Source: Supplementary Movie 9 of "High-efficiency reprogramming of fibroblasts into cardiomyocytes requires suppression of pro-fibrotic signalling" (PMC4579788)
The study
The authors use viruses to force expression of cardiac transcription factors in mouse embryonic and adult fibroblasts, aiming to turn them into cardiomyocyte-like cells, and test how microRNAs and pro-fibrotic signalling (TGF-β and ROCK pathways) affect the process.

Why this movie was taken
It is part of the tests on adult cells. Adult cardiac fibroblasts (ACFs) from C57BL/6 mice received retroviruses carrying GHMT2m (GATA4, Hand2, Mef2C and Tbx5 plus the microRNAs miR-1 and miR-133) and were treated with A83-01, a small-molecule inhibitor of TGF-β signalling. The culture was filmed by about 4 weeks. It is a single greyscale transmitted-light view of live cells on an inverted microscope with a CCD camera, at 25 °C according to the methods. There is no fluorescent marker, so nothing in the image labels cell identity. 128 frames; the frame interval and scale are not given, and no clock or scale bar is visible in the first and last frames.

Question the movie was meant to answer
Do any of the treated adult cells show activity typical of functional cardiomyocytes and, if so, which cells in the field and with what pattern over time?

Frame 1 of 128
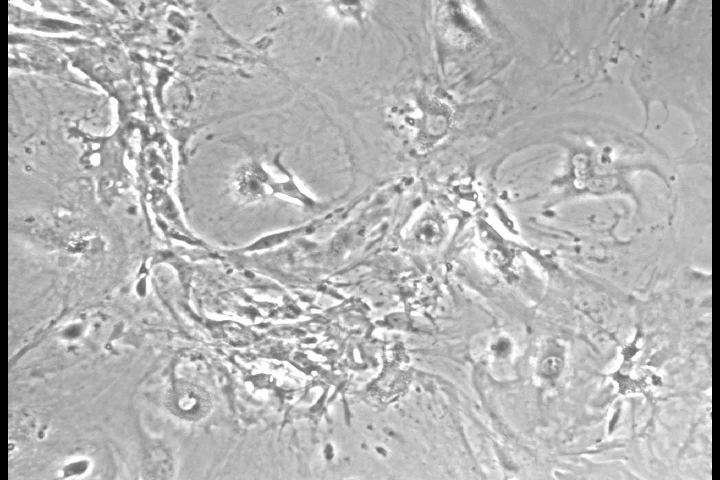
These adult cardiac fibroblasts have been pushed toward a heart-muscle program, and the culture is a mixture in which each cell may have converted to a different degree. GATA4, Hand2, Mef2C and Tbx5 drive cardiac genes, while miR-1 and miR-133 help silence the fibroblast program. A83-01 blocks the TGF-β receptor kinase (ALK5), so less Smad2/3 signalling should sustain the stress-fibre-rich myofibroblast state that resists conversion.

A functional cardiomyocyte-like cell would release calcium in spontaneous pulses, shorten its sarcomeres and relax again, and could pace neighbours through gap junctions. The movie therefore tests for quick, repeated shortening that returns to the same position, unlike slow crawling or one-way myofibroblast contraction. Cells that merely adhere to a beating cell could also be tugged passively.

At this moment, very broad, thin cells with granular material around their nuclei still look fibroblast-like. Between them, thicker elongated cells and debris-like material pile into a branching cord and a dense cluster, with phase halos marking their thickness. A small spindly cell lies on or beside one broad cell. The cord and cluster are plausible places for contraction, but shape does not establish identity, I can resolve no sarcomeres, and a single frame cannot show beating.

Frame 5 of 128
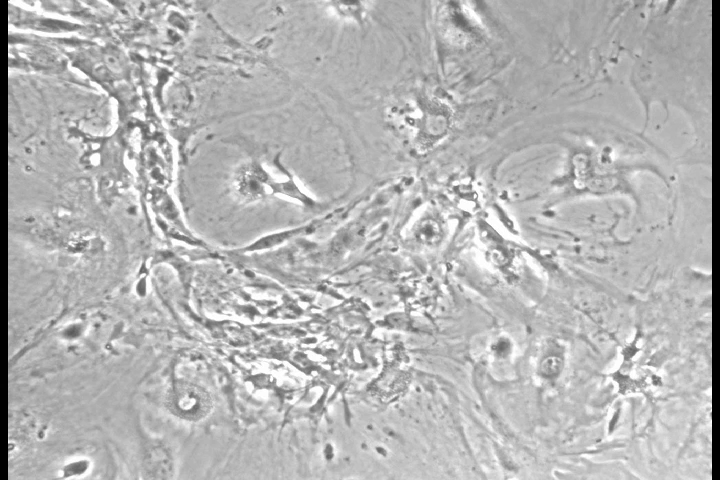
Several groups of packed cells are already contracting, while the broad, thin cells are still. The upper strands of the dense cluster start displaced and spring back by frames 4–5, which is the relaxation of a beat that began before filming or at its start. A small group of granular cells between the cluster and the round-nucleated cell shortens and is most displaced at frame 3. The packed cells next to the round-nucleated cell move as well, most at frame 5.

The upper cord, its end away from the cluster, holds still to frame 3. It then shortens quickly, and by frame 5 its contents have been pulled toward that far end. Quick, reversible movement at separate sites is what calcium-triggered sarcomere shortening would produce; crawling or one-way myofibroblast contraction would not spring back. The spindly cell and the broad cell's granules give no matching movement, so neither stage drift nor a focus change explains it. The strokes are small, probably because the cells are anchored at both ends and only partly filled with working sarcomeres.

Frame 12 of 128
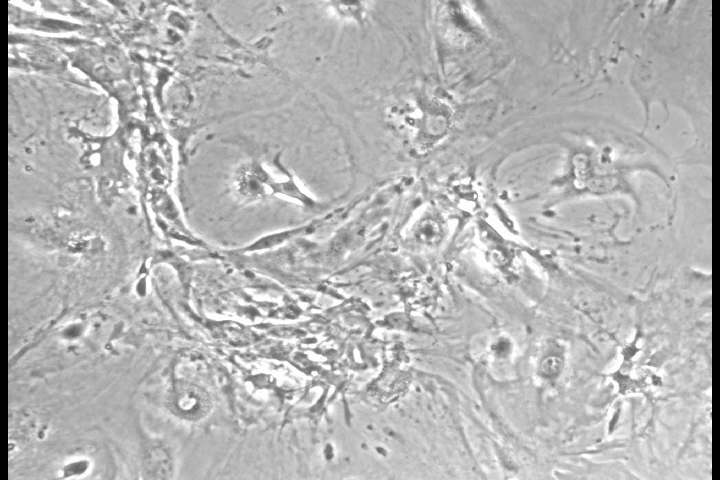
The cord completes a beat, and its contraction travels. The upper cord is most shortened at frame 6 and has almost regained its resting pattern by frame 12, so one twitch there lasts about eight frames. The active zone meanwhile moves down the cord toward the dense cluster, crossing its middle by frames 9–12, and cells there deform as those behind them relax. The strands attached to the cord's far end are pulled in step with the twitch, so the cord exerts real force on its neighbours.

The spread is as slow as the twitch itself. An action potential passing through gap junctions should engage so short a stretch almost at once, so a calcium wave, in which release at one site triggers release at the next, is probably driving the front. No calcium signal is recorded here, so that is an inference. The cluster's strands relax and then begin to shorten again at frame 12. The broad cell's thin sheet and the spindly cell on it stay still.

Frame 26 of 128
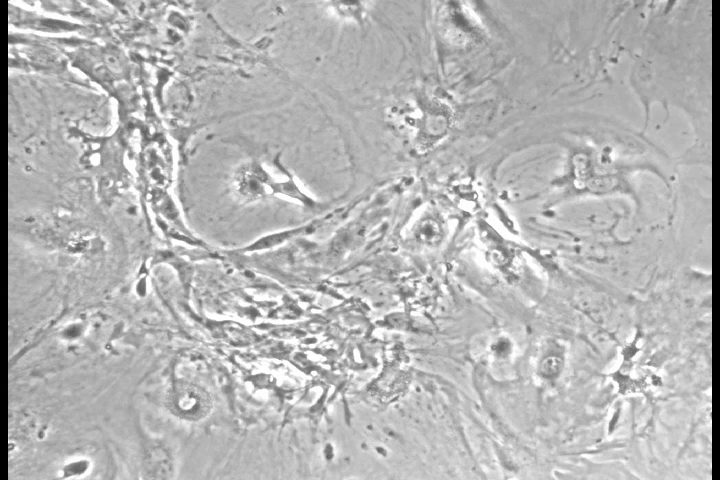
The cord's contraction front reaches its lower stretch and dies out there, and the cord then rests. Cells in the lower cord deform at frames 13–15 and recover by frame 17, after which the upper cord keeps its resting pattern through frame 26. Relaxation that restores the earlier pattern fits calcium being pumped back and cross-bridges letting go.

The dense cluster beats on a different clock. Its upper strands shorten around frame 13, and that contraction also travels, starting on the side facing the round-nucleated cell and reaching the side nearer the cord by about frame 20. A second begins at frames 22–23, and the cluster's lower strands join by frame 26. The granular cells beside the cluster twitch again at frame 20, 17 frames after their first. The packed cells next to the round-nucleated cell twitch at frames 14 and 19. Sites this close but this poorly matched probably have their own pacemakers with little electrical coupling. The broad cell shows no visible response.

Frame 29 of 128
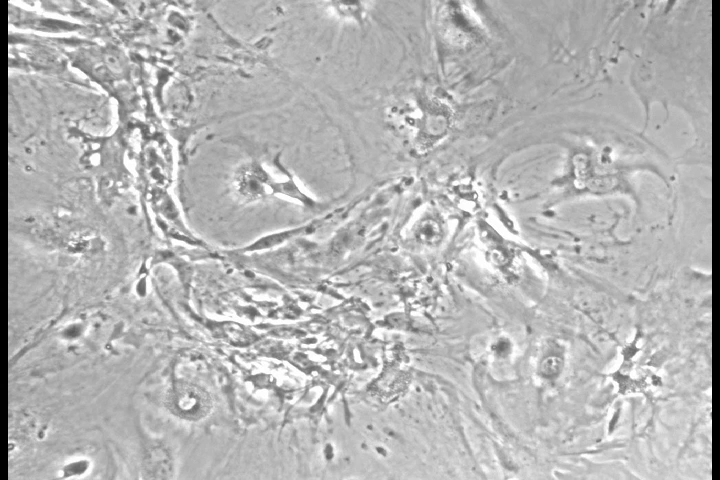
The lower strands of the dense cluster make a strong contraction, and the cord starts its second beat before they have recovered. The strands are most displaced at frame 27 and already springing back at frame 29. In the cluster's upper strands a contraction is again moving toward the side nearer the cord.

The upper cord is still at frame 27, begins to deform at frame 28 and is clearly shortening by frame 29, with its contents drawn toward the far end as before. It starts 24 frames after the first beat started, so the same cells have now fired twice in the same manner, as a pacemaking cell that reloads its calcium stores between releases would do. The spindly cell and the broad cell's granules hold still, which rules out a focus change across the field. Cluster and cord are only a frame or two apart here, but their earlier beats were not, so shared timing is not yet supported.

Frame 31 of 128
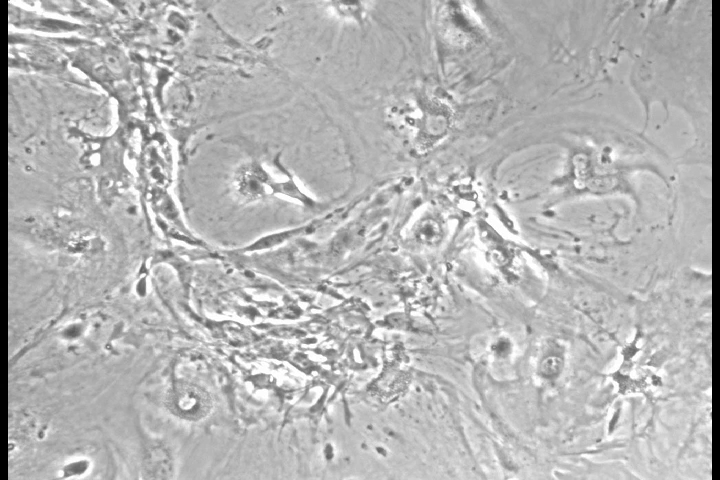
The upper cord reaches the peak of its second beat at frame 30 and is already springing back at frame 31. The peak comes 24 frames after the first, and the cord's contents take the same path toward its far end, so this is a repeated contraction of the same cells. Slow actomyosin remodelling would neither reverse within a frame nor repeat so faithfully.

The cluster's lower strands have meanwhile almost returned to rest, so cluster and cord are in opposite phases. On the far side of the broad cell, the packed cells next to the round-nucleated cell shorten at frames 30–31, and the thick cell beyond it begins to deform by frame 31, first in the part away from its ring. Several small groups are thus active at once without sharing a phase. The broad cell between them is not visibly deformed, so it carries no large pull from one group to another.

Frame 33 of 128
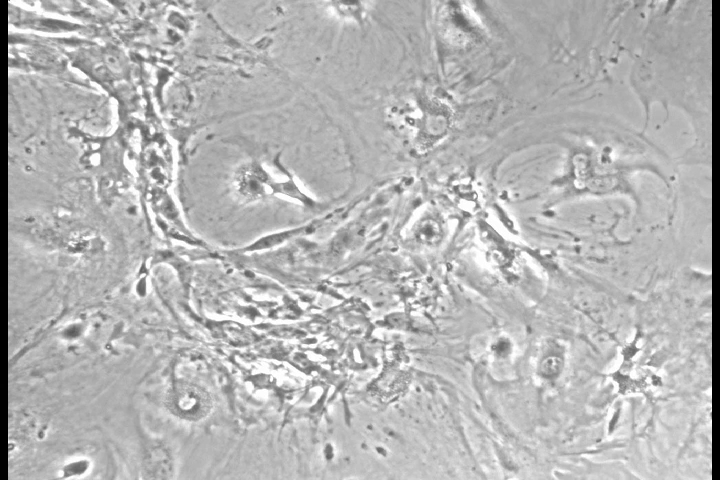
The thick cell beyond the round-nucleated cell contracts strongly. The part away from its ring is most deformed at frame 32 and the ring at frame 33, when its outline blurs as the cell thickens and its contents shift. The one-frame lag suggests that shortening spreads through the cell, probably as calcium release moves along it.

The cord is in the relaxing half of its second beat. Its upper contents recover while the active zone moves down toward the middle of the cord, repeating the travelling pattern of the first beat. The packed cells next to the round-nucleated cell are relaxing too, about two frames ahead of the thick cell's ring. They might have helped trigger the thick cell through contact or coupling, but their earlier twitches were not followed by a strong response there, so independent firing is at least as likely. The spindly cell and the broad cell's granules stay still between the sites.

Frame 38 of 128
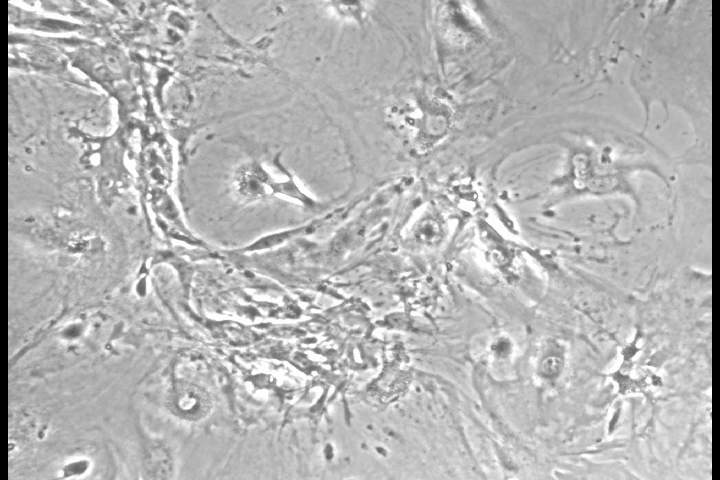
The thick cell beyond the round-nucleated cell completes its contraction. From its peak at frame 33 it relaxes steadily, its ring sharpening again from frame 35 and back to its resting form by about frame 37. The full cycle takes six to seven frames, about as long as a twitch in the upper cord, with a quick rise and slower recovery that fit calcium release followed by reuptake.

The cord finishes its second beat by frame 35. This time the travelling front fades in the middle of the cord at about frame 36 and does not visibly engage the lower stretch, so propagation can fail. A calcium wave dies out when release at one site falls short of triggering the next, for example where stores have not refilled. The cluster's upper strands and the granular cells beside it contract again at frames 37–38, the granular cells 17 frames after their last twitch. The packed cells next to the round-nucleated cell twitch at frame 38. The spindly cell remains still.

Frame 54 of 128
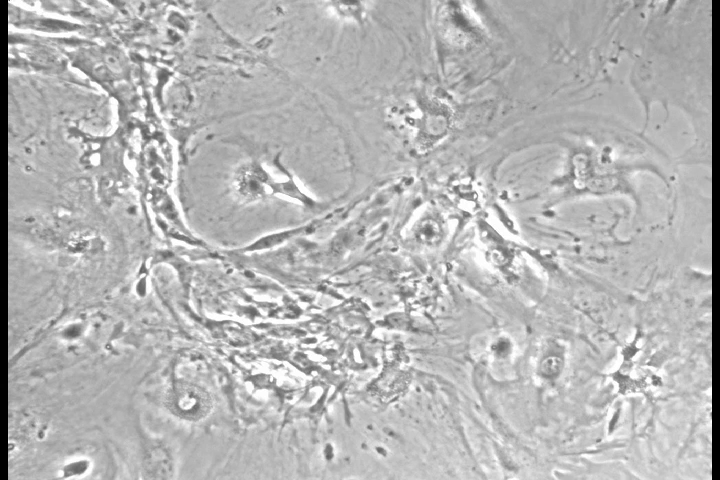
The culture keeps beating at several separate sites, and the cord starts its third beat. The upper cord rests from about frame 36 to frame 51, begins to shorten at frame 52 and peaks at frame 54, again 24 frames after the previous peak. Two equal intervals make a regular pacemaker in the cord likely.

The other groups follow their own timing. The cluster's lower strands contract around frame 44, only 17 frames after their last beat, and its upper strands move almost throughout. The packed cells next to the round-nucleated cell contract around frame 49. The thick cell beyond it is at rest from frame 37, then deforms weakly around its ring at frames 53–55 while its other part stays still. That looks like a partial contraction, perhaps calcium release confined to one region of the cell. Separate rhythms in neighbouring groups point to poor coupling, and the broad cell still shows no deformation of its own.

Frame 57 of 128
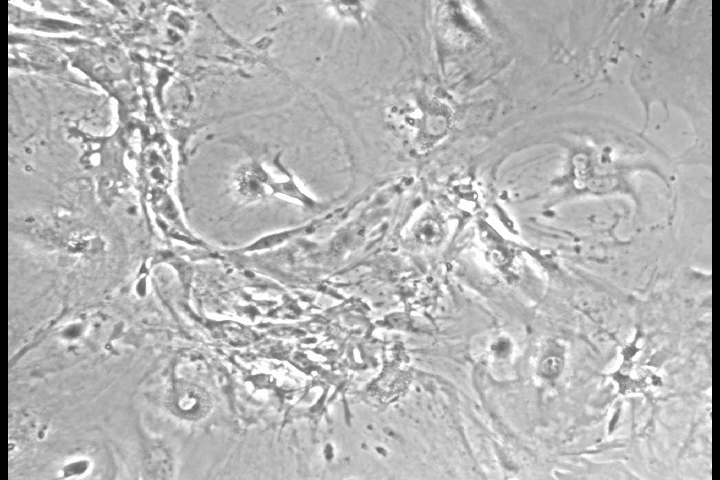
The cord relaxes from its third beat while its contraction front travels on. The upper cord springs back after frame 54, and by frames 56–57 the deformation has moved toward the middle of the cord, along the same route as in the first two beats. Starting repeatedly from the same end suggests that one cell or small group there acts as the pacemaker.

In the dense cluster a contraction is moving through the upper strands toward the side nearer the cord, so the two fronts head toward each other from separate starting points. The thick cell beyond the round-nucleated cell is at the peak of a weak twitch around its ring at frames 54–55 and is almost relaxed by frame 57, when the packed cells next to the round-nucleated cell twitch briefly. The strands attached to the cord's far end are tugged with its beat, but the spindly cell and the broad cell's granules do not move.

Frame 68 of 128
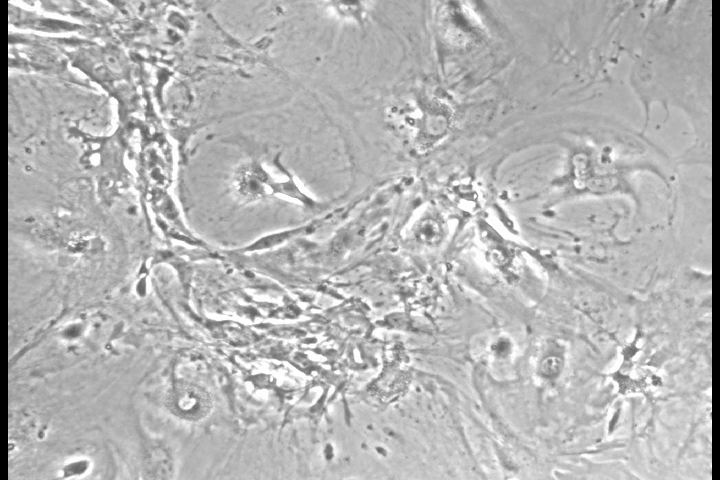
The cord's third contraction runs its full course. The upper cord is back at rest by about frame 61, and the front reaches the lower cord, where cells deform most at frame 62 and recover by frame 65. Conduction that faded mid-cord in the previous beat has now succeeded, so the path is probably excitable along its whole length but unreliable. The front again slows in the lower stretch and shows no clear spread into the dense cluster.

The cluster's strands contract around frames 60 and 68 on their own schedule. The granular cells beside it twitch at frames 61–63, 25 frames after their last beat and so later than their earlier interval of 17. The packed cells next to the round-nucleated cell contract at frames 65–67. The thick cell beyond it stays at rest after its weak twitch. Most groups therefore repeat, but only the cord has kept a steady interval so far, and irregular firing elsewhere fits immature pacemaking or variable calcium release.

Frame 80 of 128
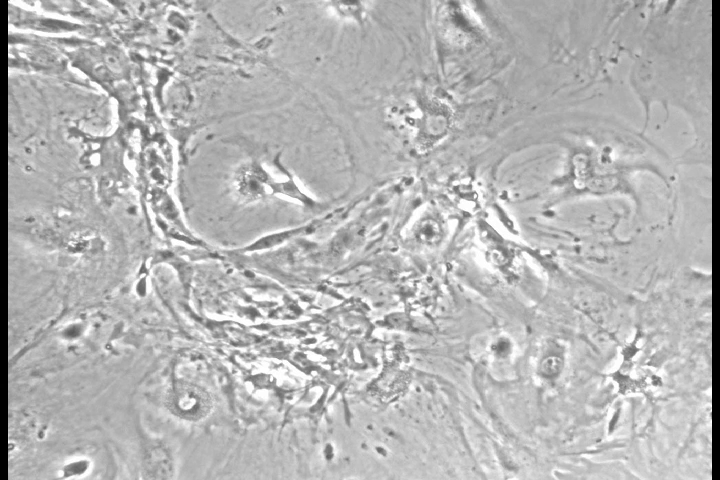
The cord pauses while other cells keep beating. It stays at rest through frame 80, 26 frames after its last peak, so the steady interval of 24 has been broken and a beat is delayed or skipped. Pacemaking in converted cells may depend on how fast calcium stores refill or on a slowly drifting membrane potential, either of which could make intervals vary.

In the dense cluster a contraction crosses the upper strands from frame 68 to about frame 75, again moving toward the side nearer the cord, yet the cord does not fire. That argues against effective coupling between them. The cluster's lower strands begin a new contraction at frames 79–80. The thick cell beyond the round-nucleated cell twitches around its ring at frames 74–77 and relaxes, while the rest of the cell barely moves, so this is another partial contraction. The granular cells beside the cluster give a weak twitch at frame 78. The spindly cell and the broad cell remain undisturbed.

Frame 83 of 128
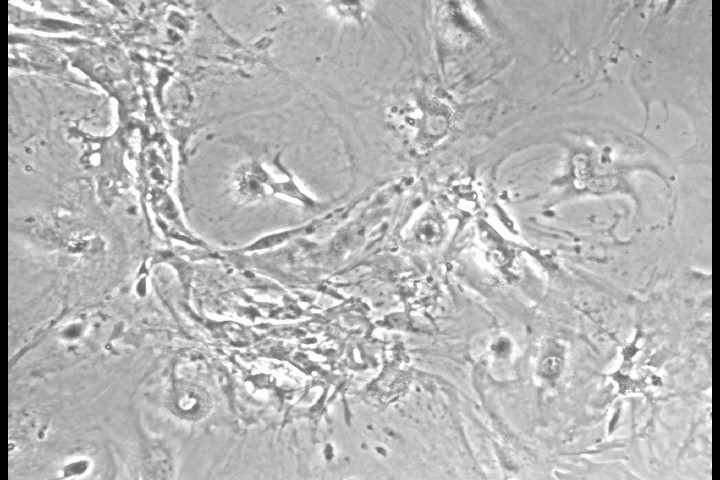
The thick cell beyond the round-nucleated cell contracts strongly for a second time. It is at rest at frames 80–81, starts to deform at frame 82 and by frame 83 both its ring and the rest of the cell have shifted, as in its strong contraction 50 frames earlier. The weaker twitches between the two involved mainly the ring, so this cell probably switches between partial and whole-cell calcium release.

The packed cells next to the round-nucleated cell contract at the same moment. They were also active when the thick cell last fired strongly, which hints at occasional coupling, but they have twitched many times without it. The dense cluster's lower strands reach peak shortening at frame 81 and are relaxing by frame 83, and its upper strands are strongly displaced. The cord remains at rest, now about 29 frames after its last peak. The spindly cell and the broad cell's sheet do not move, so the strong beats nearby pass little force to them.

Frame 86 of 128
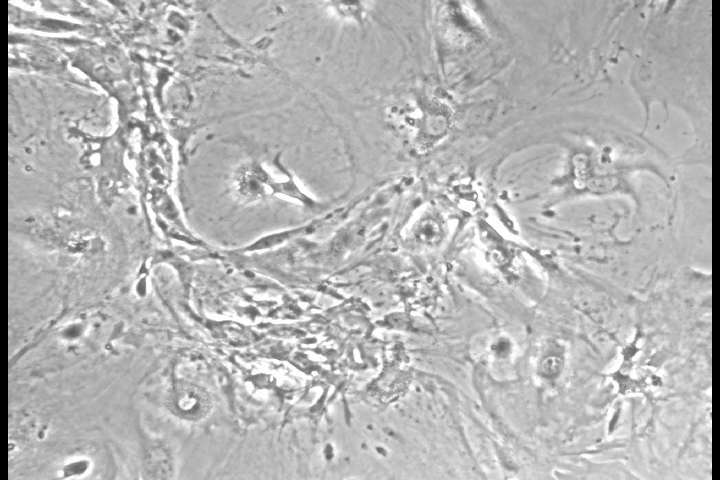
The thick cell beyond the round-nucleated cell relaxes from its second strong contraction, and the cord resumes beating. The thick cell's ring recovers from frame 83 to frame 86, while its other part lags slightly and is nearly at rest by the end. The rise within about two frames and slower recovery match its first strong beat, so both events are contraction and relaxation of the same cell.

The packed cells next to the round-nucleated cell return to rest by frame 86, and the dense cluster's lower strands finish relaxing. Another contraction is already crossing the cluster's upper strands toward the side nearer the cord. At frame 86 the upper cord begins to shorten again after its long pause, from the same end as before. The cord could have fired on its own delayed schedule or been nudged by the cluster, but the cluster has beaten repeatedly without triggering it, so its own pacemaker is the likelier cause. The spindly cell stays still.

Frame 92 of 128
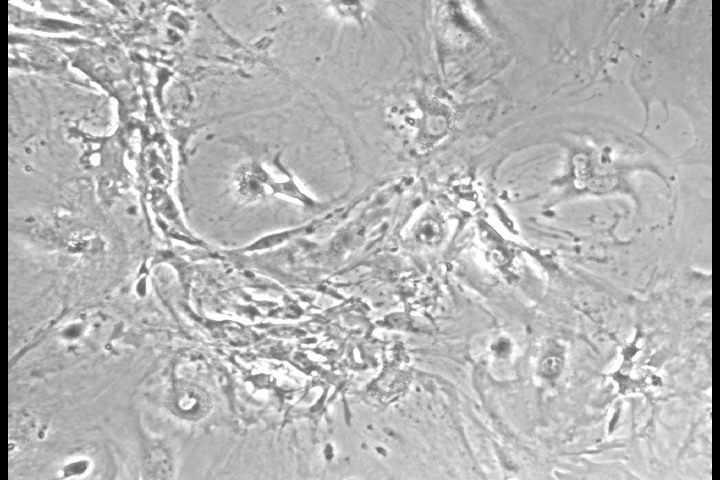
The cord makes its fourth beat. The upper cord is most shortened at frames 87–88, 34 frames after the previous peak, and almost relaxed by frame 92. The stroke is as large as before, so the longer pause delayed the contraction without weakening it. The contraction front again travels down the cord and has passed its middle by frame 92. The strands attached to the far end are pulled at frames 87–89, which shows a passive tug on neighbouring material.

In the dense cluster a contraction reaches the side nearer the cord by about frame 92, and cells at the junction of cord and cluster begin to move. The cord's own front has not arrived there, so the cluster probably moves the junction. The thick cell beyond the round-nucleated cell rests. The broad cell's sheet and the spindly cell do not respond, although the cord contracts right beside them, so that broad cell is probably only weakly attached to the cord.

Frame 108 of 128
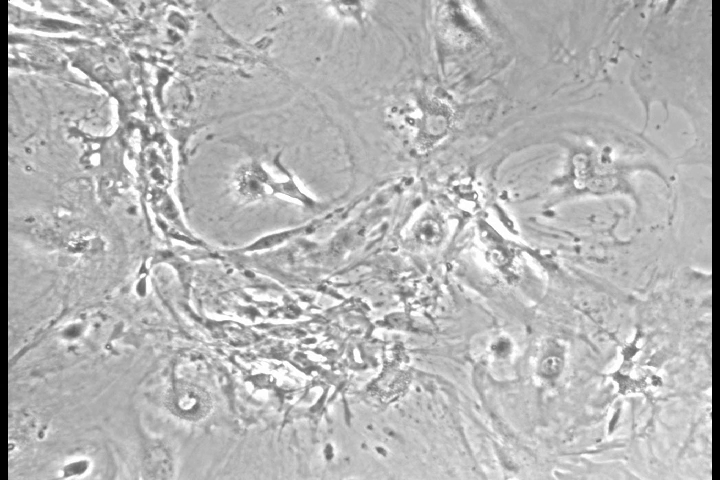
The cord's fourth contraction front reaches the lower cord and fades near its base. Cells in the lower stretch deform most around frame 95, and a faint disturbance continues toward the junction with the cluster until about frame 101; the cord then rests through frame 108. This is the farthest any front has visibly travelled here, perhaps because the longer pause let calcium stores refill more fully along the cord.

The other groups stay active. Contractions move through the cluster's upper strands around frames 93–97, with further shortening near frame 101 and a new one starting by frame 108. The packed cells next to the round-nucleated cell contract around frame 100. The granular cells beside the cluster give their strongest twitch at frame 103, 25 frames after a weak one, so stroke size varies from beat to beat. The thick cell beyond the round-nucleated cell shows only a weak movement of its ring around frame 95. The spindly cell and the broad cell's granules remain still throughout.

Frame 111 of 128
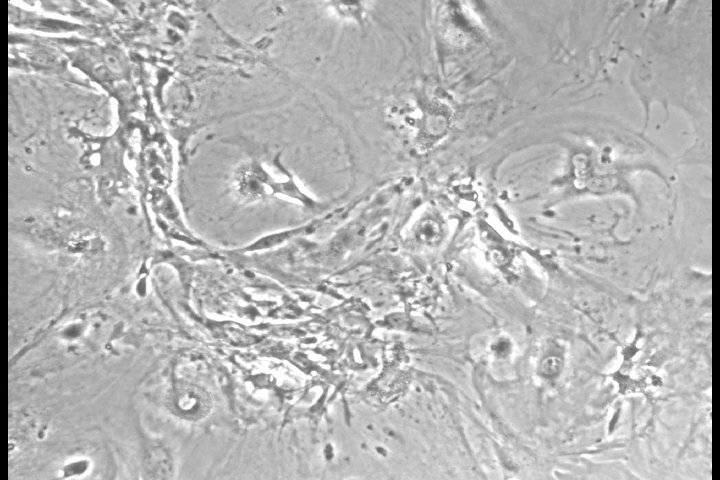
The dense cluster contracts strongly while the cord is still at rest. The cluster's lower strands begin to shorten at frame 109 and are most displaced at frame 111, 30 frames after their last strong beat. A contraction also crosses the upper strands toward the side nearer the cord, so much of the cluster is engaged at once. Repeated reversible strokes of similar size at this site identify it as contractile tissue, probably several converted cells lying together.

The thick cell beyond the round-nucleated cell twitches weakly around its ring at frames 110–111, without the whole-cell deformation of its strong beats. The packed cells next to the round-nucleated cell are quiet. The cluster's movement does not displace the broad cell's granules or the ring-bearing cell below the cluster, so its force stays largely within the cluster. The upper cord shows at most the first trace of movement at frame 111.

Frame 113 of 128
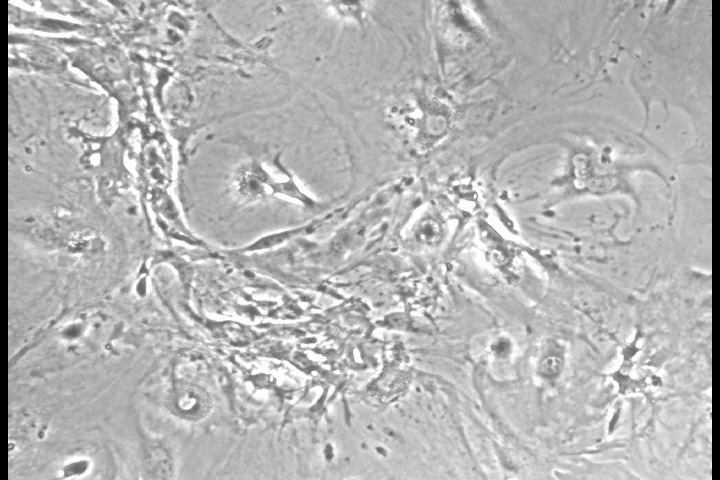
The cord fires its fifth beat as the dense cluster relaxes. The upper cord starts to shorten by frame 112 and peaks at frame 113, 25 frames after its last peak, so it has returned close to its earlier interval of 24. Its contents again move toward the far end and the attached strands there are pulled, repeating the pattern of every previous beat.

The cluster's lower strands have been springing back since frame 111, while the contraction in its upper strands has reached the side nearer the cord. The cluster's beat therefore just precedes the cord's. A link is possible, but the two have usually been out of step, so coincidence between separate rhythms is likelier. The packed cells next to the round-nucleated cell also contract at frames 112–113, and the weak twitch in the thick cell beyond it has ended. The spindly cell and the broad cell's granules do not move, so these events are local.

